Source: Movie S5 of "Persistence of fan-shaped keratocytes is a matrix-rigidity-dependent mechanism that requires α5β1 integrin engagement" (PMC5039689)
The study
The authors culture epithelial keratocytes from scales of the cichlid Hypsophrys nicaraguensis, plate them on substrates of different stiffness and protein coating, and test how stiffness and integrin binding affect cell shape and migration.

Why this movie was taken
The cells are on a stiff surface coated with poly-L-lysine (PLL), to which cells can attach without specific integrin engagement. Fibronectin (FN), a matrix protein that integrins bind, is added to the culture medium at t = 150 s (0:02:30 on the clock). The view is a single panel of unlabelled cells in grey transmitted light (the paper describes DIC for its time-lapse tracking); there is no fluorescent marker. Images are about 5 s apart and the clock (h:min:s) runs from 0:00:00 to 0:33:10. Legend playback speed 75×. Scale bar 20 µm.

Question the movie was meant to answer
Does adding fibronectin to the medium change the shape or movement of keratocytes on PLL, and if so, when?

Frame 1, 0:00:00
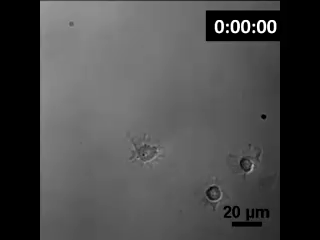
Fish keratocytes are epidermal cells that close wounds in the skin, and they normally crawl fast and steadily as a fan. Actin polymerises along a broad, flat lamellipodium at the front, integrin adhesions transmit force from that network to the substrate, and myosin II contracts the rear and sides while the rounded cell body is carried behind. Here the integrin link is missing by design: poly-L-lysine is a polycation that holds the negatively charged cell surface electrostatically, without a specific integrin ligand. Fibronectin, added at 0:02:30, can adsorb to the surface and give integrins something to bind, so the movie asks whether restoring that link restores shape and movement.

Before fibronectin, the three keratocytes are attached but poorly spread and show no clear front or rear. Each has a compact body, roughly 10 to 15 µm across, ringed by thin, spiky processes pointing in many directions; the cell nearest the right edge of the group has the most lopsided fringe, but none has a smooth crescent-shaped lamellipodium. The spikes could be filopodia-like protrusions or retraction fibres left where the edge withdrew while stuck to the polycation; one frame cannot separate these. Nor can it show whether the cells are moving, though their symmetry suggests they are probably stationary.

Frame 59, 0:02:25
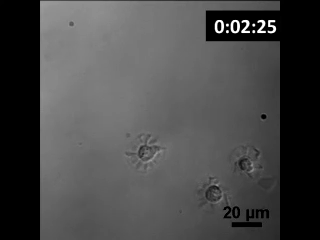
Still five seconds short of fibronectin, the keratocytes are protruding constantly but going nowhere. Over nearly two and a half minutes each cell body stays within about a micrometre of where it began, whereas keratocytes on a surface carrying the integrin ligand RGD crawl at roughly 7 to 10 µm/min (PMC3086868), so the cells are indeed stationary. Their edges are not idle: the dark ribs around each body change number, angle and length within 10 to 20 s, fastest in the rightmost cell, on all sides, with no side winning.

A faint, thin, nearly circular lamella spans the ribs, so my earlier picture of isolated spikes was incomplete; many are probably folds or ruffles in this skirt, and their rapid turnover argues against fixed retraction fibres. Probably actin polymerises all around the rim but, lacking a firm integrin clutch, the network slips inward and buckles instead of pushing the cell in one direction. In other keratocytes weak adhesion does go with fast inward actin flow and small, round cells (PMC3086868), but flow is not visible here, so that remains inference. This restless, unpolarised state is the baseline for fibronectin.

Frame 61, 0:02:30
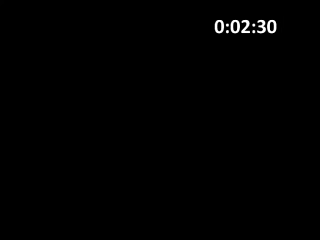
Fibronectin enters the medium now, but this frame is blank, so the keratocytes' response cannot be seen. The blackout coincides with the addition; it probably marks the handling step or a deliberate break, and says nothing about the cells themselves. The last visible state remains three unpolarised, stationary cells with ruffling rims.

What should follow is inference. Fibronectin is a large, slowly diffusing protein, so mixing by the added fluid probably sets how fast it reaches the cells. It is net negative at neutral pH and should adsorb readily to the polylysine, first on exposed surface around each cell and less easily beneath it. Integrins at the protruding rim would then probably meet ligand first. If a missing clutch is what stalls these cells, their rims should smooth and spread before one side wins. Because adding liquid can itself disturb cells, a brief jolt would be weaker evidence than a sustained change.

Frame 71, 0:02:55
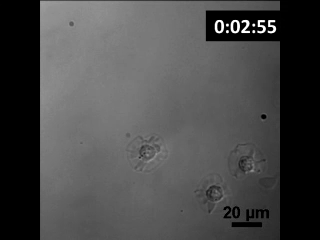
Twenty-five seconds after fibronectin was added, the three keratocytes are back in view and still unpolarised, so any integrin engagement has not yet reorganised them into crawling fans. Each keeps a rounded body, about 11 µm across, within a thin, roughly circular lamella about 25 µm wide, and dark ribs still cross that skirt. The cells evidently survived the addition without detaching or rounding up.

The rim is now traceable around much of each cell, with smooth arcs between the ribs. That could be early spreading as rim integrins find adsorbed fibronectin, but refocusing after the addition could equally make a thin edge easier to see. The rightmost cell has more lamella on the side away from its lower neighbour and its body sits off-centre, a possible bias rather than a committed front, since these rims already fluctuated. Fibronectin is probably still mixing and adsorbing; what happened during the 25 s blackout is unknown.

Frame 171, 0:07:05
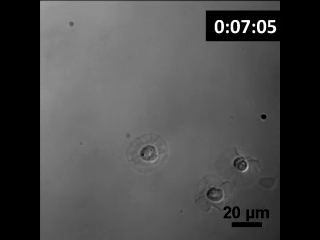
In the first few minutes after fibronectin the keratocytes' rims fold less and broad lamellae open, but no cell can yet hold one as a front. Between about 0:03:55 and 0:04:55 the ribs in all three skirts are roughly a quarter weaker than before addition, and by 0:05:50 the left and rightmost rims are about 40% weaker, while the lower cell's improve no further. Early softness of the picture could contribute, but the rightmost body is again as crisp as before while its rim stays smoother. By 0:05:00 the rightmost cell had a fan with its body at the rear, and its lower neighbour had a large lobe on the opposite side, bounded by two folds. Both lost these shapes within about two minutes.

The rightmost cell's body stayed put behind its fan, then shifted about 5 µm toward its left flank after 0:05:40, as lamella opened there: the first clear displacement, but not yet persistent crawling. The left cell remains centred in a round lamella about 27 µm wide, no larger; it is smoothest near 0:05:20 to 0:05:45, and faint ribs are back by 0:07:05.

Probably, patchy integrin engagement lets parts of the rim grip and flatten, while myosin-driven contraction has not yet fixed a rear. Three cells and no fibronectin-free addition leave spontaneous fluctuation or handling possible.

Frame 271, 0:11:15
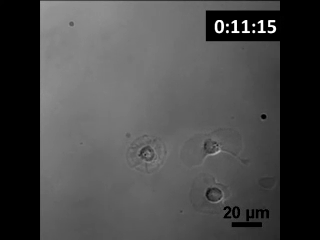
About five to nine minutes after fibronectin, one keratocyte has become polarised and is crawling, while its neighbours have not. At first the rightmost cell still has two lobes, a fan on its left flank and another pressed against the lower cell's rim; the second lobe folds and withdraws by about 0:08:30, leaving the fan as the only front. Its body then follows, about 22 µm in just over four minutes, at 4 to 5 µm/min early on and at 8 to 9 µm/min between 0:08:30 and 0:09:50. It curves away from its lower neighbour, then slows as the lamellipodium broadens to about 40 µm in two lobes. Contact with the neighbour might have chosen which lobe was lost, but one event cannot show that.

Its smooth, concave rear and the thin tail drawn out behind the body from about 0:09:10 suggest that the front now grips well enough to pull, probably through integrins, while myosin contracts a rear still tethered at one spot.

The lower cell stays put, but its lamella smooths and enlarges on one side by 0:11:15. The left cell stays round and partly refolds, though less than before fibronectin. Persistence makes a handling jolt less likely; the uneven timing probably reflects local fibronectin or each cell's chance of breaking symmetry.

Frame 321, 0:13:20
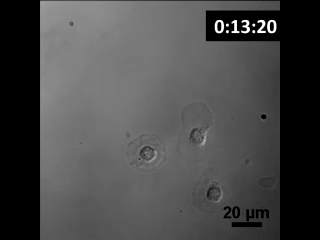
The leading keratocyte frees its rear and crawls again, but then loses its single front. The tail still anchored the cell at 0:11:15; it thinned to a thread by 0:12:00 and was gone by 0:12:20, leaving a small spot at its former end, possibly a torn membrane remnant. The two lobes began merging into one broad lamellipodium before the release, and the body was already gaining speed: about 3 to 4 µm/min until 0:11:40, 7 by 0:12:00, and a peak near 10 µm/min around 0:12:30. The merged front therefore probably pulled harder on a weakening tail, with myosin contraction helping to empty it, and detachment removed the last of the restraint rather than starting the surge.

By 0:13:20 the body has slowed to under 2 µm/min, about 12 µm from its start, and the lamella is pinched into two lobes on opposite sides. Probably the lobes now pull against each other, so the front can protrude but does not yet hold a stable direction.

The lower cell keeps an enlarged lamella that is now mostly smooth, with only a ridge or two near one margin, and granular cytoplasm spreads out beside its rounded body, which stays put. It therefore seems to have stopped buckling before it can crawl. The left cell remains round and folded, so the response is still uneven.

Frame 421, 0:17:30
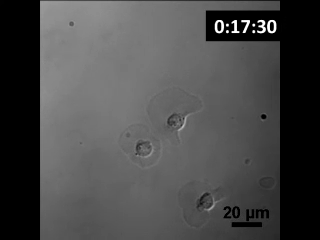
All three keratocytes now have smoother lamellae and have moved, so by 15 minutes after fibronectin the response has spread beyond one cell. The leading cell resolves its two-lobed conflict: one lobe withdraws by 0:14:40 while the other becomes a single front facing the left cell. That front meets the neighbour's rim at about 0:14:35 and for nearly a minute is moulded into a hollow around it, while the body is still carried about 4 µm forward. The front then opens past the neighbour, the lobe beside it narrows into a tail by 0:16:10, and the body turns away, briefly at 10 µm/min or more, before slowing as the tail persists. Neither rim collapses at first touch, so simple blocking explains the turn as well as contact inhibition does, and the cell has turned before without this neighbour.

The lower cell gradually builds a broad front opposite a trailing process and crawls about 7 µm, its first clear migration. The left cell stays folded until 0:16:50, then smooths, extends away from the leading cell and shifts about 4 µm from 0:16:10. Probably enough integrin engagement now couples actin to the substrate to suppress buckling. Contact might have biased the left cell, but its smoothness must last to count as spreading.

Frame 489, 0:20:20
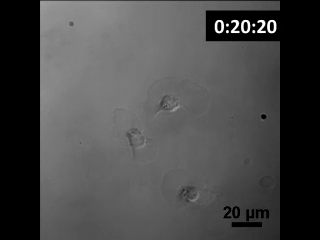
All three keratocytes now crawl at once: their bodies travel about 13 µm (leading cell), 12 µm (lower) and 8 to 9 µm (left) in under three minutes, the first two at a fairly steady 4 to 5 µm/min rather than in earlier bursts. They move while still changing shape, so for now traction does not depend on a stable front.

The leading cell's outer lobe withdraws by 0:18:30, then re-extends by 0:18:55. Its other side has been against the left cell's rim since about 0:17:45, and a seam lies between them until roughly 0:19:10. From about 0:18:30 that flank turns ragged and retracts, and it spreads again only after a gap has opened, near 0:20:00. The timing would suit contact inhibition, but the raggedness runs along the free edge as well as the seam, and contact lasted most of a minute before it began, so withdrawal in favour of the outer lobe is as likely. Its tail shortens without halting the body.

The left cell pulls into two opposite lobes, with a dark fold along one flank from 0:18:55, so its smooth disc did not last but became a migrating, bipolar shape. The lower cell narrows its front while a lamella opens around its trailing process. Probably integrins now transmit traction, but myosin has not yet suppressed protrusion at the rear.

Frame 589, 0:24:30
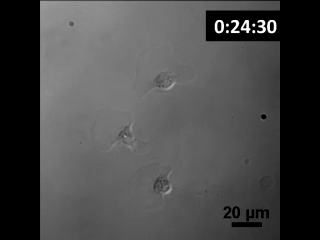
The lower keratocyte has now polarised into a near-classic crescent, 20 to 22 minutes after fibronectin. Until 0:21:40 its body moves only 2 to 3 µm, stalled between lamellae at front and rear. Its trailing lamella then collapses, and between 0:22:25 and 0:23:10 the body surges at roughly 10 to 12 µm/min, drawing out a long thread. It continues at about 5 µm/min, leaving scattered remnants behind a smooth fan about 30 µm wide. Losing the competing rear protrusion as speed rises fits myosin contraction finally fixing a rear, though myosin is not visible.

The leading cell keeps travelling, about 15 µm in all, while its outer lobe retracts, re-extends and shrinks again; its front can therefore fluctuate without stopping the body. The left cell splits into three lobes by 0:21:40, then merges two into one broad front by 0:24:30, but shifts only about 6 to 7 µm and still has a trailing process. Integrin grip is probably shared; rear formation remains individual.

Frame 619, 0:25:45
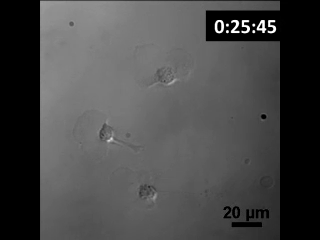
The left keratocyte finally polarises, so all three cells have now crawled behind a dominant front at some point, though none holds it permanently. Its last trailing lobe collapses into a tail about 20 µm long, pinned at its far end, while the front opens into a smooth fan. The body travels about 13 µm, peaking near 15 µm/min at about 0:25:00 and slowing to about 5 µm/min by 0:25:40 as the tail still holds. This matches the lower cell's surge after its rear protrusion collapsed: probably myosin contraction disposes of the competing lobe and integrin grip in front turns protrusion into traction.

The lower cell covers about 11 µm, at roughly 8 µm/min, with its rear thread still attached, but by 0:25:45 part of its fan has withdrawn, leaving separated lobes, so its crescent was not stable. The leading cell manages only about 4 µm: its outer lobe folds from 0:25:10, then re-expands forward beside the main fan, with a cleft between them. A single front thus goes with speed in the left cell, but the lower cell stays fast as its front breaks up; what both have lost is a competing lamella at the rear.

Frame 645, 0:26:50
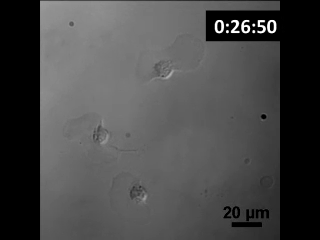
Fronts are being traded between lobes: the lower keratocyte rebuilds one broad fan, the left cell loses its own, and the leading cell switches sides. The lower cell's separated lobes rejoin into a crescent about 34 µm across, and its rear thread is no longer discernible, while the body advances at about 6 µm/min. That is no faster than when its front was broken, so having one whole fan does not by itself set its speed.

In the left cell, a cleft divides the fan. One lobe pushes outward about 6 µm, while the other spreads back toward the tail. The body slows to about 3 to 4 µm/min. The tail thins to a bent thread, probably because its contents drained forward and the spreading lobe shifted its base, lowering tension.

The leading cell's outer lobe expands about 10 µm as the former main fan shrinks, and the body moves 4 to 5 µm. Probably the lobes compete for limited membrane or actin; integrin grip supports protrusion without choosing its direction.

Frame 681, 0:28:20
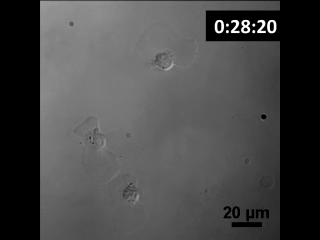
The left keratocyte turns, with its lamella reorganising more than its body: the lobe on its rear flank becomes the dominant lamella and its old outward lobe shrinks to a small triangle. The body shifts only about 4 µm, veering toward the new lobe without doubling back, so this is a change of front rather than a reversal of travel. The tail thread stays attached until 0:28:05. By 0:28:20 only a short piece and a spot remain, so it probably detached or tore, too late to have started the turn.

The new lobe meets the lower cell's rim from about 0:27:35, and a straight seam forms between them by 0:28:20. Neither edge has clearly collapsed after some 45 s, so contact here blocks advance at the seam without prompt withdrawal, which weakens a simple contact-inhibition reading. The lower body still glides about 5 µm, roughly parallel to its former course.

The leading cell switches sides again: the former main fan re-expands about 18 µm as the outer lobe shrinks, and the body advances about 6 µm. This repeated exchange supports lobe competition for limited membrane or actin, while integrin grip probably lets whichever lobe is winning pull the body.

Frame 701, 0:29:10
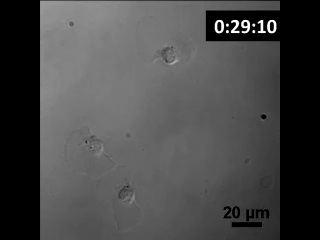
The left keratocyte completes its turn by merging two lobes into one new fan. From 0:28:45 the newer lamella spreads about 10 µm along its free side and, by about 0:29:00, takes in the old triangular lobe. The body follows about 4 µm, leaving a short spike at its rear.

The seam with the lower cell persists but lengthens, tilts and shifts several micrometres toward the left cell. The lower cell thus gains ground as its neighbour's front turns to open substrate. Contact appears to redirect protrusion rather than collapse it, perhaps by limiting actin-driven advance locally, though the fan might have turned anyway.

The lower cell pays with its crescent: a cleft separates the lobe at the seam from a narrower, straight-sided one, and its body slows to 3 to 4 µm/min. The leading cell's main fan advances about 5 µm with its body while the outer lobe roughens and barely shrinks, so here both lobes coexist during travel. Integrin grip probably sustains traction, but fronts remain negotiable.

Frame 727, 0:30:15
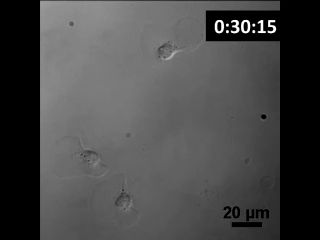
The left keratocyte converts its new fan into migration, while the other two again shift protrusion between lobes. Its front advances about 10 µm into open substrate, and its body follows about 8 µm, fastest until 0:29:30, then at 5 to 6 µm/min. The fan thus pulls the cell, consistent with integrin traction at the front and probable myosin contraction behind.

The seam with the lower cell becomes two distinct rims by 0:30:15, as both cells withdraw lamella from its inner end. Contact was therefore reversible; retraction came late and might simply reflect each cell's turn.

The lower cell expands its seam-side lobe into a broad lamella, shrinks its straight-sided lobe, and draws the former upper margin into a thin tail, while its body glides about 5 µm. The leading cell's roughened outer lobe swells into a smooth disc as its main fan recedes about 5 µm; its rear spike disappears and its body moves only about 3 µm. This again fits competition for limited membrane or actin.

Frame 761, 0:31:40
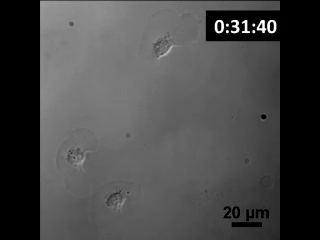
The left keratocyte now clears its rear and stalls in front. Its rear lamella collapses into a thread by 0:31:00, then to a short spike by 0:31:25. The body travels 7 to 8 µm, slowing over the last 30 s as the leading rim pulls back about 3 µm. Two side lobes swell instead, stretching the lamella to about 45 µm. Probably actin-driven protrusion shifted to the flanks, while integrin traction and myosin contraction had already brought the body forward.

One flank again reaches the lower cell's rim, and neither collapses at once, so contact still looks permissive. The lower cell reassigns its rear: lamella spreads around the former tail between 0:30:40 and 0:31:25, while its straight-sided lobe withdraws, leaving short spikes; the body moves about 5 µm.

The leading cell's main fan re-expands about 10 µm as its outer lobe narrows, and its body advances 3 to 4 µm, again fitting lobe competition. About 29 minutes after fibronectin, movement persists without a fixed front.

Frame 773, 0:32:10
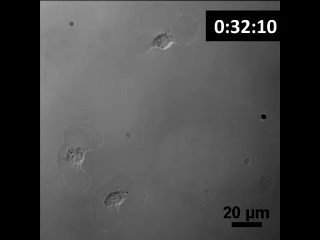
The arrangement of the lobes now seems to matter more than their number: the leading keratocyte travels with two, while its neighbours stall between opposed ones. In the leading cell both lobes lie ahead of the body. The main fan advances about 4 µm, the outer lobe largely holds, and rear-flank lamella narrows to a short spike as the body follows about 4 µm, roughly 8 µm/min. Probably integrin traction from both lobes adds up while myosin contraction clears the rear.

The left cell's flanks pull apart around a body that shifts only about 1 µm. Its free-side lobe grows 3 to 4 µm; the lobe touching the lower cell shrinks by about 3 µm, and a narrow gap appears. That makes contact look less permissive than I said, although lobe competition would do the same.

The lower cell's continuous rim divides into three lobes, two of them extending about 4 µm, and its body also moves only about 1 µm, probably because their tractions largely cancel.

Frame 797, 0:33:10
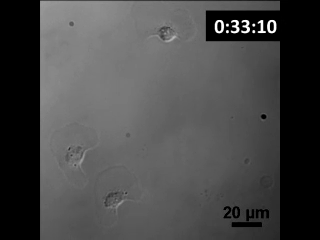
Over the last minute the neighbours resolve their competing lobes into broader fronts, but their bodies have not yet followed. In the lower keratocyte, the lobe facing open substrate withdraws to a pointed spike by about 0:33:00, the rear lobe shrinks, and a smooth fan advances about 6 µm between them. The left cell's free-side lobe widens about 9 µm while the lobe beside its neighbour narrows, separating the two rims. Both bodies stay within about 1 µm, so front choice seems to precede traction on the body. The leading cell, still with two lobes ahead, carries its body 5 to 6 µm.

So cells that ruffled in place before fibronectin folded less within the first few minutes after it and opened short-lived fans by 2.5 minutes; one crawled by 6 to 7 minutes, and all had moved by 15. Integrin clutching of actin flow probably explains this, but without a fibronectin-free addition, time or handling remain possible. Lasting single fronts never appeared.

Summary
Keratocytes crawl when actin polymerisation pushes a flat lamellipodium forward, adhesions transmit force to the substrate and myosin II contracts the rear. On poly-L-lysine, before fibronectin, the three cells were attached and active but stationary: folds turned over within 10–20 s around unpolarised rims (0:00:00–0:02:25). Actin was probably slipping inward without a firm integrin clutch.

After fibronectin at 0:02:30, the cells were still unpolarised at 0:02:55, but their rims soon folded less: by roughly a quarter at 0:03:55–0:04:55, and by about 40% in two of the three cells by 0:05:50. Short-lived fans appeared by 0:05:00. One cell lost a second lobe that lay against its neighbour and was crawling persistently by 0:08:30–0:09:50, at 8–9 µm/min. The lower cell crawled by 0:17:30, and the left cell shifted from 0:16:10 but polarised clearly only by 0:25:45. By 0:33:10 the bodies lay roughly 100, 65 and 45 µm from their starting points.

Integrin engagement with adsorbed fibronectin probably restored traction. It did not fix polarity: lobes kept swapping dominance, rears collapsed and re-formed, and cells alternated between surges and stalls.

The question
Yes, shape and movement both change after fibronectin. Folding weakens within about 1.5–3 minutes and fans open by 2.5 minutes, though they do not last; the left cell partly refolds and the lower cell stays folded until about 0:11. One cell migrates within about 6–7 minutes, and all three have moved by 15 minutes (0:17:30). Fans with contracted rears appear in the leading cell near 0:09:30, the lower cell at 0:24:30 and the left cell at 0:25:45, but none lasts.

The movie answers the timing clearly but the cause only partly. The baseline is under three minutes, the picture is blank for 25 s from the addition, and there are three cells and no fibronectin-free addition. Sustained migration argues against a brief jolt, but delayed spontaneous spreading remains possible, and integrin binding is not visible.

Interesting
1. Cells sharing one medium began crawling many minutes apart. This could reflect local fibronectin adsorption, integrin levels or chance symmetry breaking. The delay is clear, its cause uncertain. Labelled fibronectin, integrin imaging and many more cells, with vehicle and integrin-blocking controls, would separate these.

2. Lobes often traded area, one expanding as another shrank (leading cell, 0:26:50–0:31:40). They may compete for membrane or actin, or inhibit each other through tension. Alternatively, adhesion may now be too strong: keratocytes on very adhesive RGD surfaces also become asymmetric, with protrusion waves every 100–400 s (PMC3086868). I am confident of the exchange, less so of its cause, since lobes coexisted at 0:29:10. Area correlations, lower fibronectin or polylysine doses, and locally activating Rac in one lobe while measuring tension, would test these.

3. Body surges accompanied the emptying or collapse of a rear lobe or tail (leading cell from 0:11:50, before its tail vanished at 0:12:20; lower cell 0:22:25–0:23:10; left cell near 0:25:00, with its tail still pinned). Losing protrusion at the rear may therefore matter more than detaching it, with myosin probably doing the clearing. The timing is fairly convincing, the mechanism a guess. Laser-cutting tails, mild myosin inhibition, varied polylysine density and traction force microscopy would test it.

